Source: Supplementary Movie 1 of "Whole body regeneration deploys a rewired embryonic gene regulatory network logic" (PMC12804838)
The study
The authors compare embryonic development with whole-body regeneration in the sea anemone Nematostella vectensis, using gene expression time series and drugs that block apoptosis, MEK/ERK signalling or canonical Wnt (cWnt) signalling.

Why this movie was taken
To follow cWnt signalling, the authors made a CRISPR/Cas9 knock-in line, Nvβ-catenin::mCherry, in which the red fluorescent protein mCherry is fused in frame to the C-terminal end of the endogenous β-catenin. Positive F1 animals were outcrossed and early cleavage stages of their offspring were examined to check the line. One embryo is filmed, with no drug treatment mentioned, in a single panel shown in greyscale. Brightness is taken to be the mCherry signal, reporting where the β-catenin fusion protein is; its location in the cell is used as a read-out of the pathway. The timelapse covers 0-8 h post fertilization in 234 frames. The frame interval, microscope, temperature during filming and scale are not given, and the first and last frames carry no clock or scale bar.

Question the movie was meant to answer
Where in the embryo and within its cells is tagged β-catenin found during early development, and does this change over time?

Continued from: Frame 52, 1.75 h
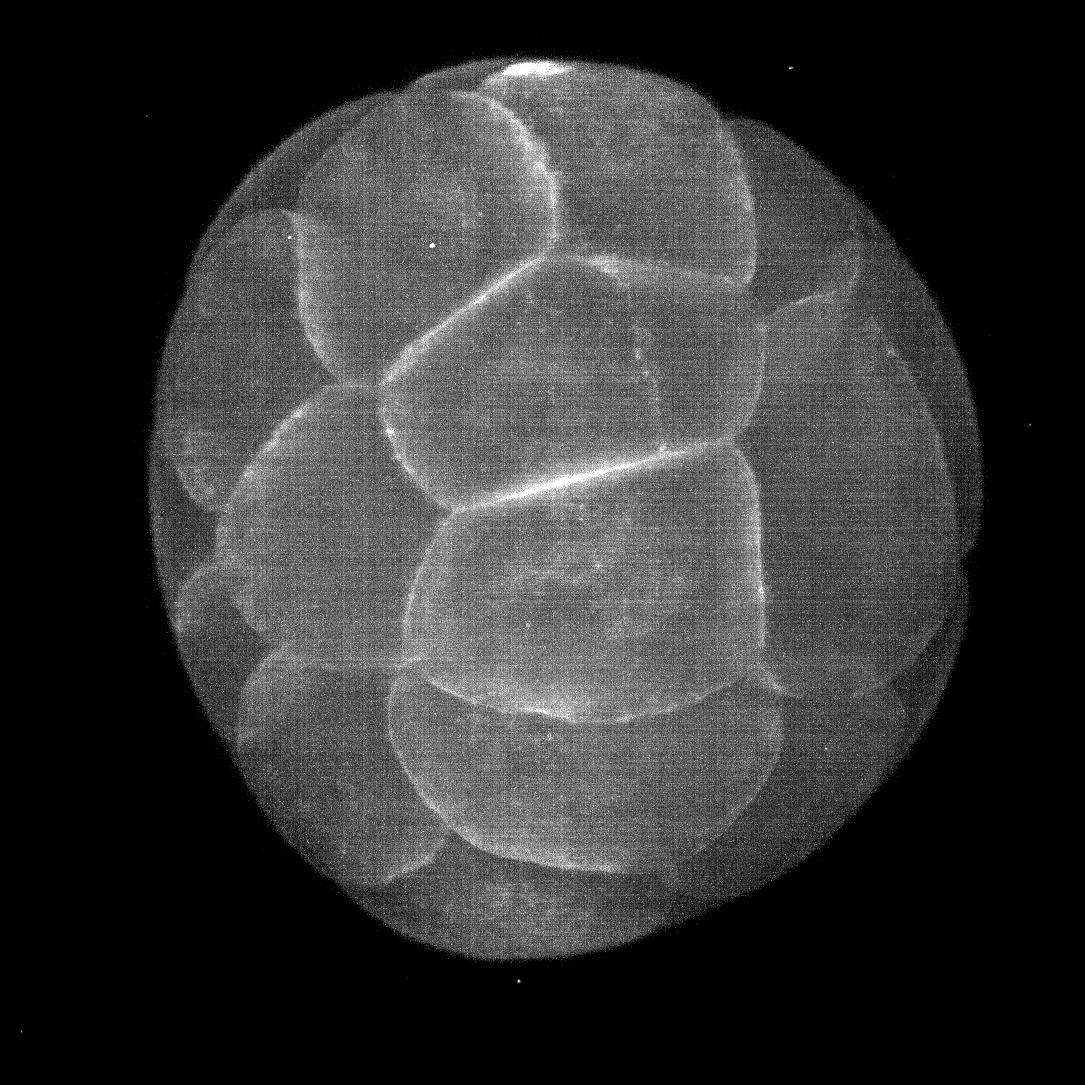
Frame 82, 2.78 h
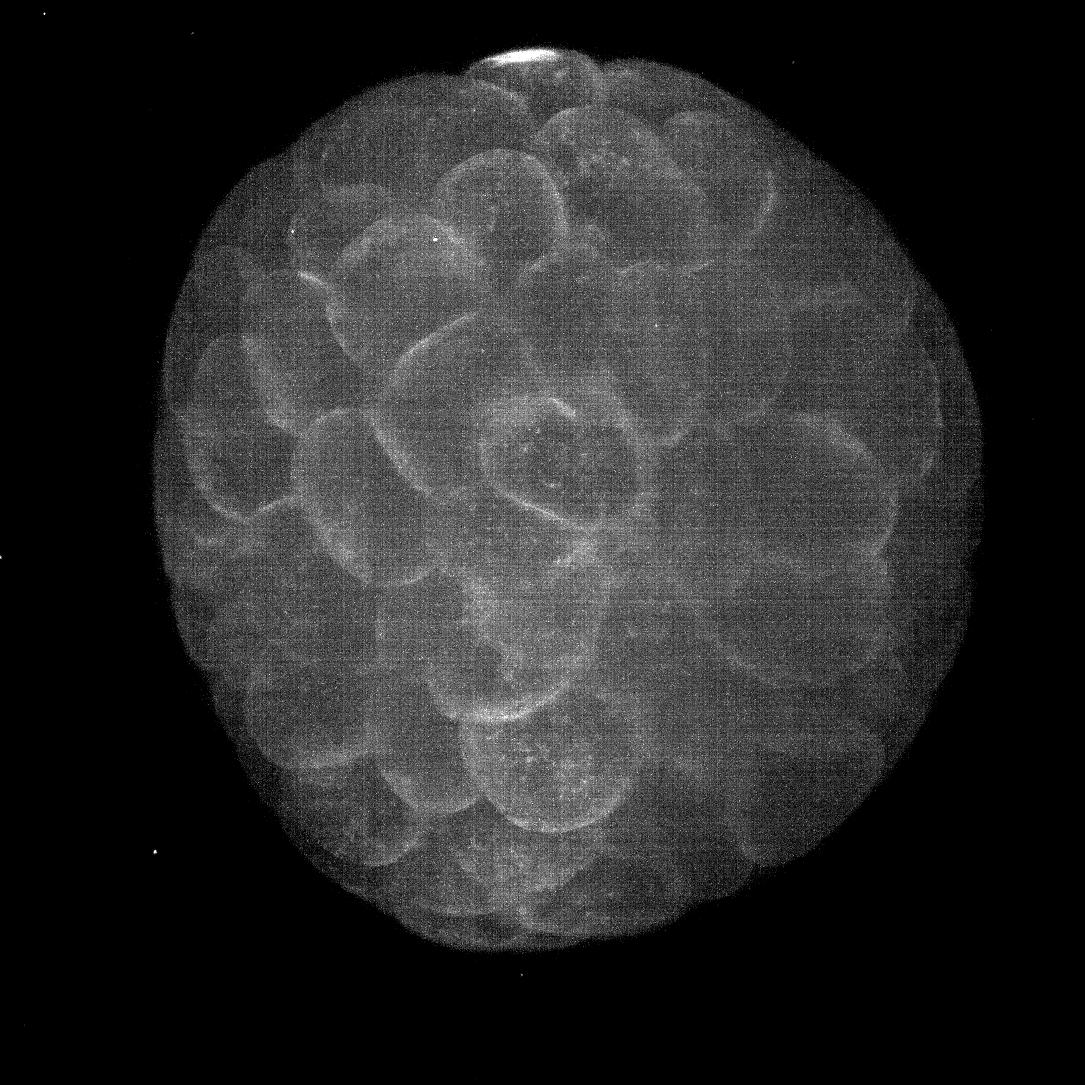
The embryo completes two more division cycles, and β-catenin now appears in what are probably interphase nuclei. After the rounding at 1.75 h, new boundaries cross the blastomeres from 1.85 h, and contacts broaden and load β-catenin by 2.09 h. The cells round and thin their contacts at 2.27 h, then repeat the sequence. Each rounding precedes a division, supporting the mitotic-rounding reading and a cycle of roughly 0.45-0.5 h.

The central pair separated only by the beaded line apparently rejoins: one new boundary divides them along a different line, and a remnant of the old one lies stranded inside a daughter cell at 2.03 h. Some early cytokinesis therefore seems reversible, although a very faint surviving membrane cannot be excluded.

Faint spots appear in a few central cells at 2.06-2.09 h and are gone by the rounding at 2.27 h. In the next interphase, from 2.47 to 2.58 h, discrete round bodies appear, about one per cell, in central cells and on both flanks, fainter on one. That flank loses them first, by 2.61 h, as its cells begin to round; the other keeps them a few minutes longer, and all are lost by 2.68 h. This is expected if nuclear envelopes break down at mitosis and release the protein, with mitosis starting slightly earlier on one side. Endogenous tagging elsewhere also first resolved faint nuclei at 32-64 cells (PMC11903683).

The flank difference is therefore mainly cell-cycle phase, with no regional cWnt bias shown, and nuclear β-catenin alone does not show TCF-dependent transcription.

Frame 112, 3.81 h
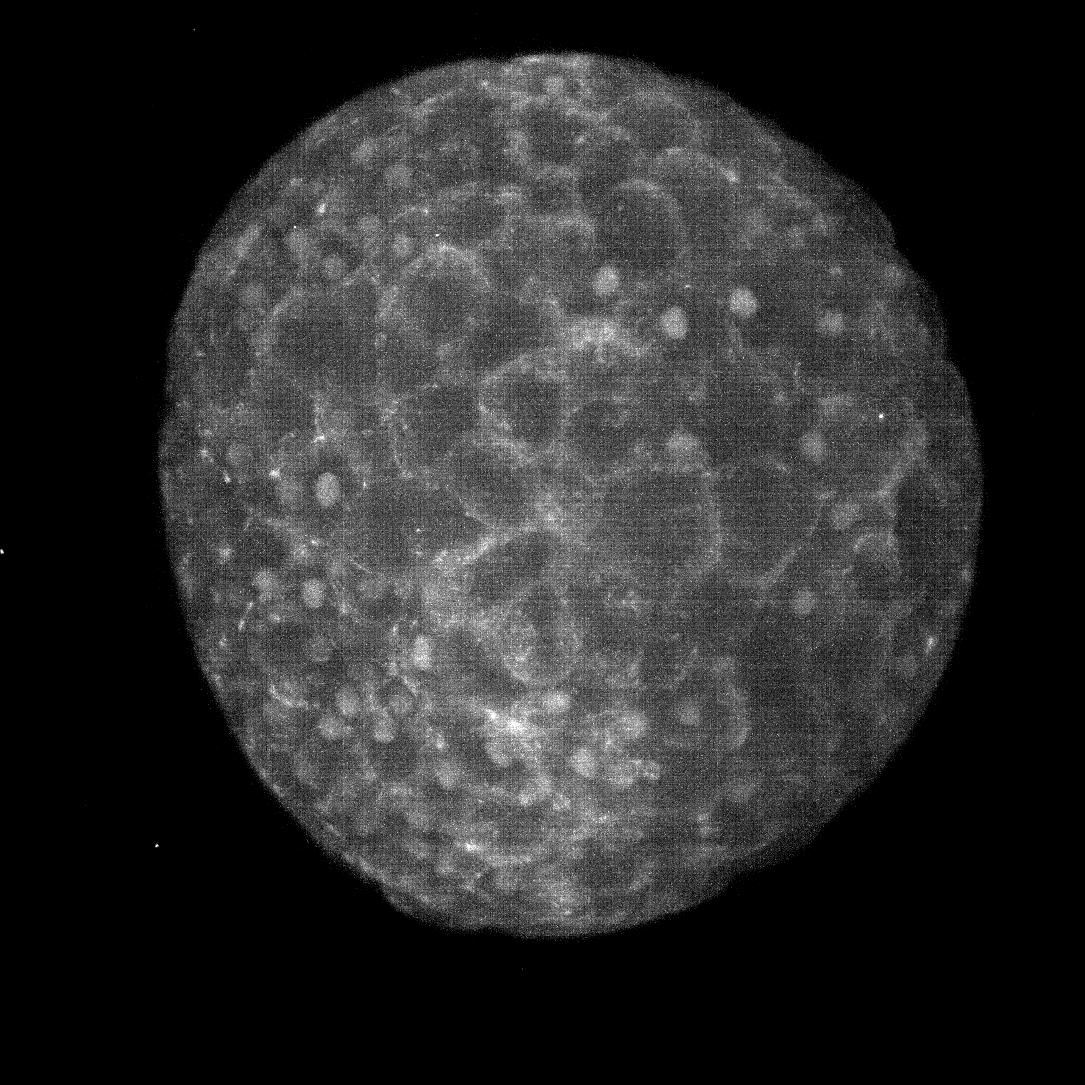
The embryo runs two more cycles, and each interphase loads β-catenin into nuclei almost everywhere on the visible face. Cells flatten by 2.95 h with small, faint nuclei, which are larger and brighter by 3.06-3.12 h, then vanish as the cells round, completely by 3.26-3.30 h. The sequence repeats, with small nuclei at 3.47 h and many bright ones by 3.64 h. Progressive import after envelope reassembly and release at mitosis would explain this, and roundings about 0.5-0.6 h apart strengthen the cycle link over refocusing.

Both flanks load, so no boundary between nucleus-positive and nucleus-negative cells is visible on this face. Import in every cell is one explanation. The other comes from an endogenous sfGFP tag, which filled nuclei only over about two thirds of the embryo, the future aboral side, although the remaining cells divided too (PMC11903683); this face could lie within such a domain. That favours regulated stability over general import, but the hidden side decides it here, and pathway activation remains unproven.

Synchrony is slipping. At 3.16-3.23 h one flank and the centre have rounded while the other flank keeps nuclei a few minutes longer, the same order as in the previous cycle. By 3.81 h the lag is wider: many central cells have rounded and lost their nuclear signal, while cells on the flanks and below keep theirs. This patchiness is better read as cell-cycle phase than as cWnt patterning. Contacts were weaker at 3.64 h than at 3.12 h, but focal depth could explain that.

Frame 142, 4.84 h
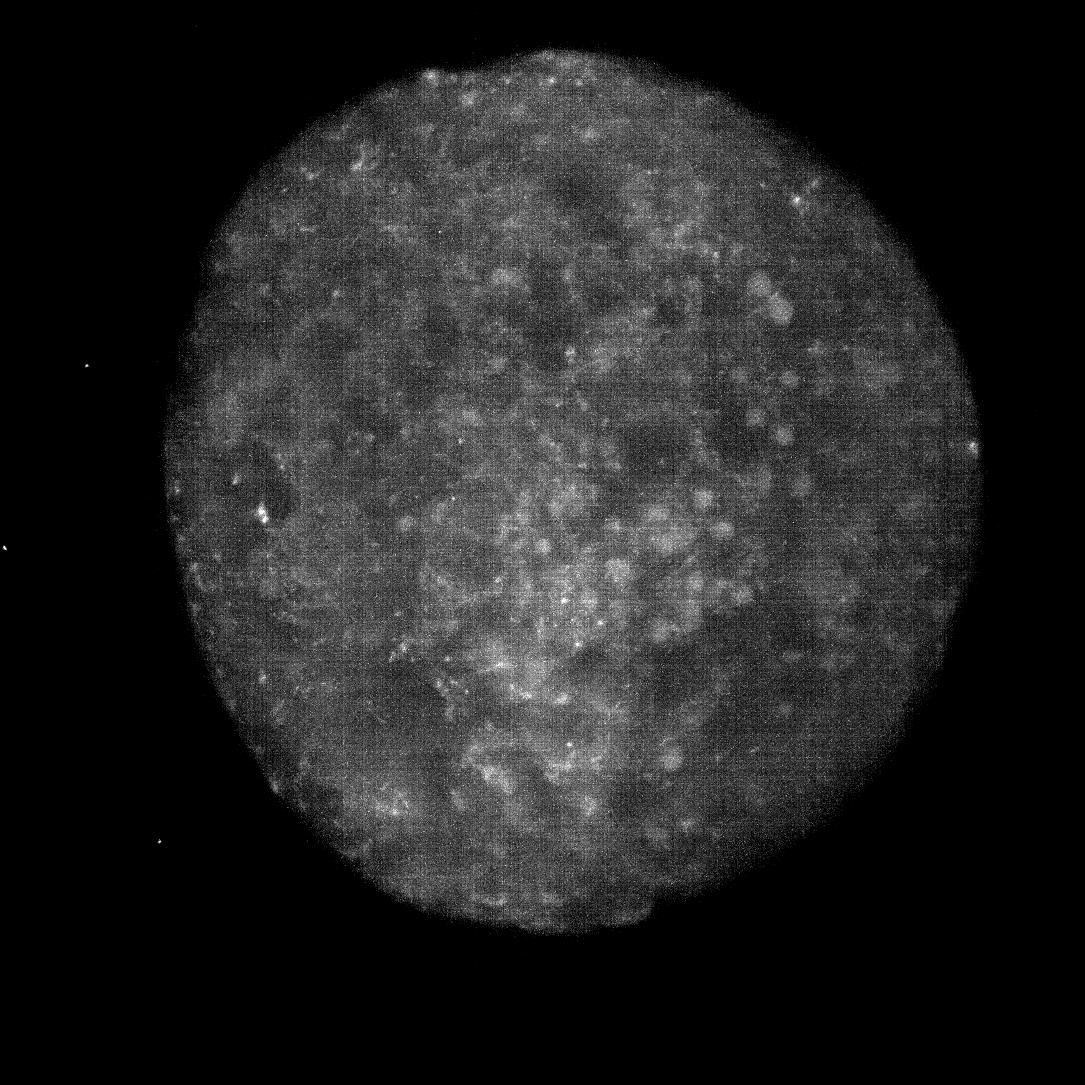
The embryo completes another division cycle and enters the next, with its cells drifting further out of step. The mitosis under way at 3.81 h spreads to the flanks, leaving few nuclei by 3.98 h. Nuclei then reload β-catenin by 4.15 h, and by 4.33 h they are smaller, far more numerous and spread over nearly the whole visible face, as expected after division.

Loss starts again at 4.50 h, in cells beside the centre, while the opposite flank and lower cells keep theirs. It is widespread by 4.67 h, where small rounded cells appear in outline. The cluster of faint nuclei at 4.84 h lies near where loss began, so it probably marks early re-entry into interphase, supporting a mitotic wave, although late-dividing cells are possible.

Central loss recurs after about 0.7-0.8 h, suggesting the cycle is lengthening from roughly 0.5 h. In many embryos, slowing and desynchrony precede the rise in zygotic transcription; that is not shown here. The brighter central band includes cytoplasm, so no regional cWnt bias is demonstrated.

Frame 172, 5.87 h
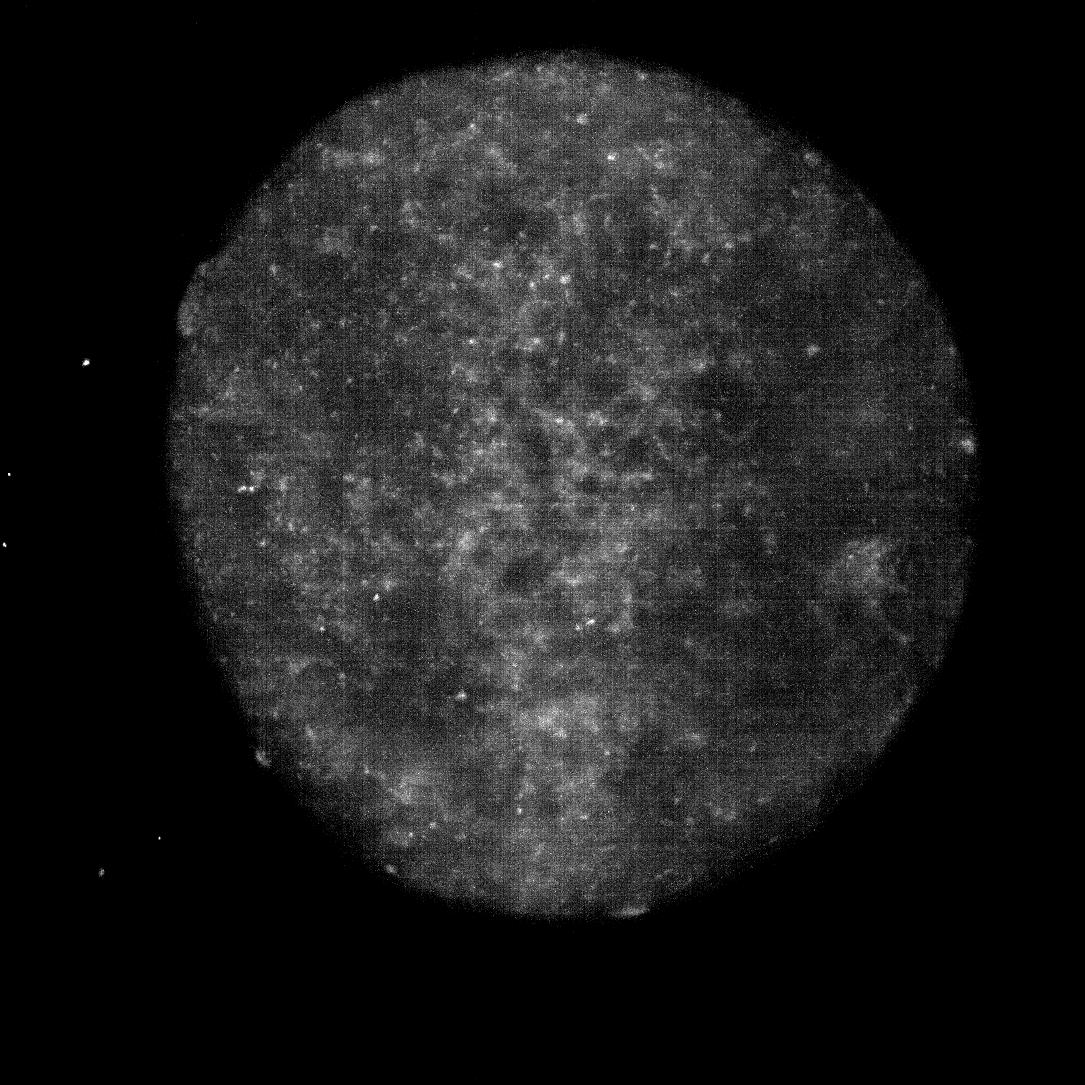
The embryo passes one more, weaker and one-sided wave of nuclear β-catenin, then stops showing nuclei at all. The nuclei near the centre at 4.84 h are joined by others toward the nearer flank by 5.01 h. By 5.18 h the central ones are mostly gone while those on the lower part of that flank persist, and only a few faint ones remain at 5.36 h. This outward order supports the mitotic wave and early re-entry at 4.84 h.

The opposite flank, which filled with nuclei at 4.33 h, shows almost none at any time in this wave, although its overall signal is no dimmer. It could be lagging, lie out of focus, or have stopped accumulating nuclear β-catenin; this is suggestive of a regional difference but too brief to establish one.

No clear nuclei return by 5.87 h, about half an hour later, when earlier cycles would have reloaded them. An endogenous sfGFP tag likewise became too weak to detect in live nuclei soon after divisions lost synchrony, while contacts stayed bright (PMC11903683). Nuclear β-catenin may therefore really have fallen, by reduced import or renewed degradation, but smaller nuclei, a deeper position in the forming epithelium, or bleaching could contribute. A longer cycle alone would not explain it unless cells paused in mitosis.

The central cells instead show a fine mesh of puncta around small dark spaces, possibly β-catenin at contacts between much smaller cells. Without resolvable nuclei, neither loss of cWnt activity nor its restriction to one side is demonstrated.

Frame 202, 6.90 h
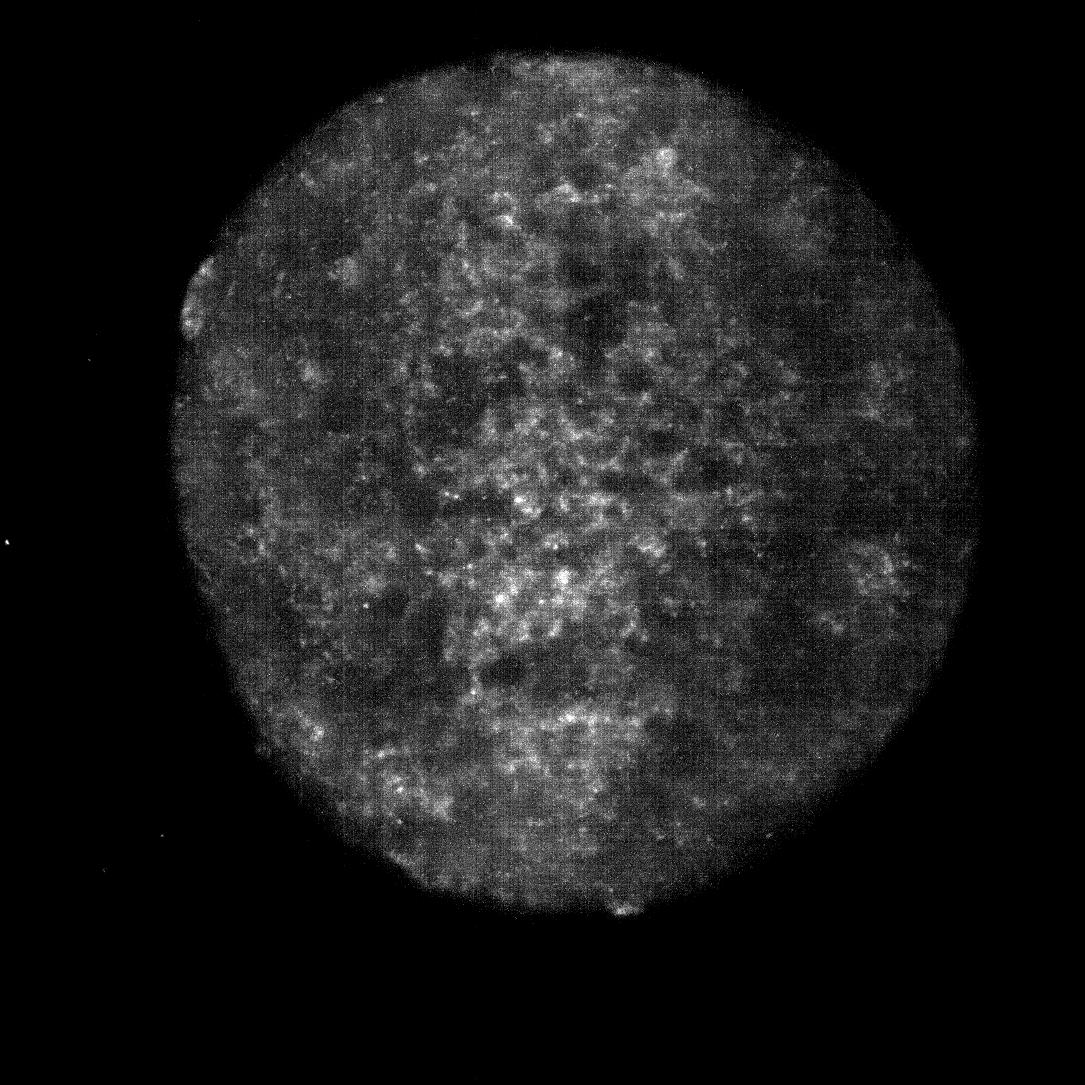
The embryo now holds its visible β-catenin in an irregular mesh, most likely along the contacts of many small cells, and nuclear loading does not return. From about 6.4 h the mesh becomes coarser and higher in contrast, ending at 6.90 h in dense clumps across the central cells. Junctions maturing as the blastula epithelium forms could do this. However, the clumps brighten mainly within a central patch that has straight, step-like edges, while the flanks stay level or dim slightly, so much of the apparent gain may come from image compositing. It therefore shows neither newly made β-catenin nor that bleaching spared the nuclei.

More than an hour without clear nuclei exceeds even the lengthened cycle, so a mitotic pause is now less likely. Reduced nuclear import, renewed degradation or a hidden nuclear layer all remain possible.

Dark spaces near the centre change between frames, and larger ones appear by 6.90 h. They may be rounded cells, unlabelled nuclei or shallow inward folds; *Nematostella* blastulae are known to fold and relax repeatedly, but the outline here stays nearly round. The central brightening is not nuclear, so it shows no regional cWnt activity.

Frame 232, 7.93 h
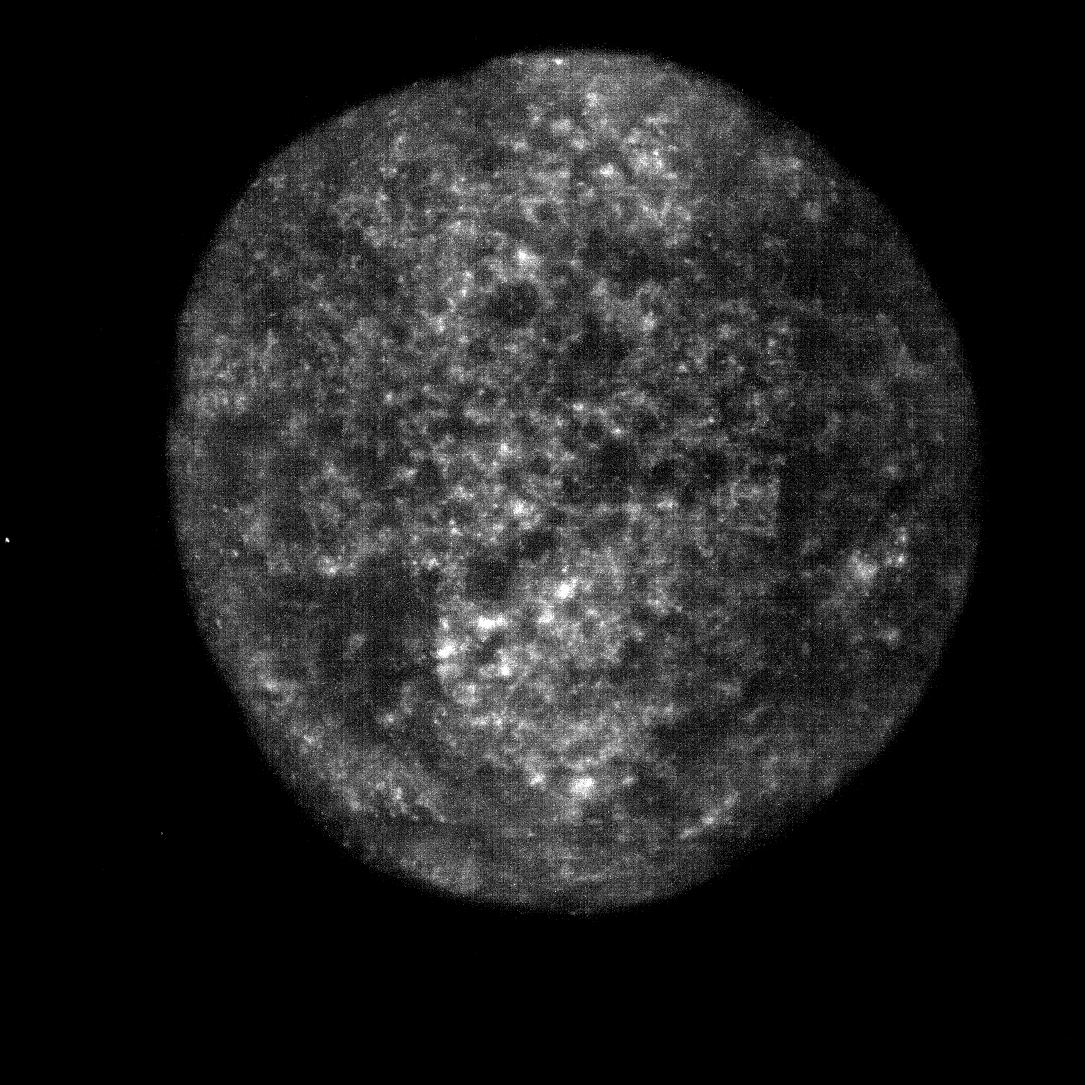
The embryo keeps its visible β-catenin in the mesh, most likely at contacts between small epithelial cells, and no nuclear wave returns. The lower central clumps brighten through about 7.6 h and stay bright, but the cells immediately beside them do not follow and the edge between them is straight and square. This is probably image compositing, so it says nothing reliable about junctions strengthening in one region.

Several round dark spaces stand out near the centre at 7.07 h, blur by 7.42 h, and others appear by 7.93 h. They could be mitotic cells rounding up, or nuclei now excluding β-catenin; their turnover slightly favours mitosis.

The outline is least round at about 7.0-7.4 h, when some flanks look flattened, and it becomes gradually smoother afterwards, with a shallow indentation left on the upper flank at 7.93 h. The change is small but would fit an epithelium that bends and relaxes, as in the folding 'prawn chip' stages placed at 7-12 h in other work (PMC3680055). Dark, curved bands inside the lower margin at 7.76-7.93 h may be part of this, though a change in focus is possible.

So far, β-catenin has marked contacts and then probable interphase nuclei, without demonstrating regional cWnt activity.

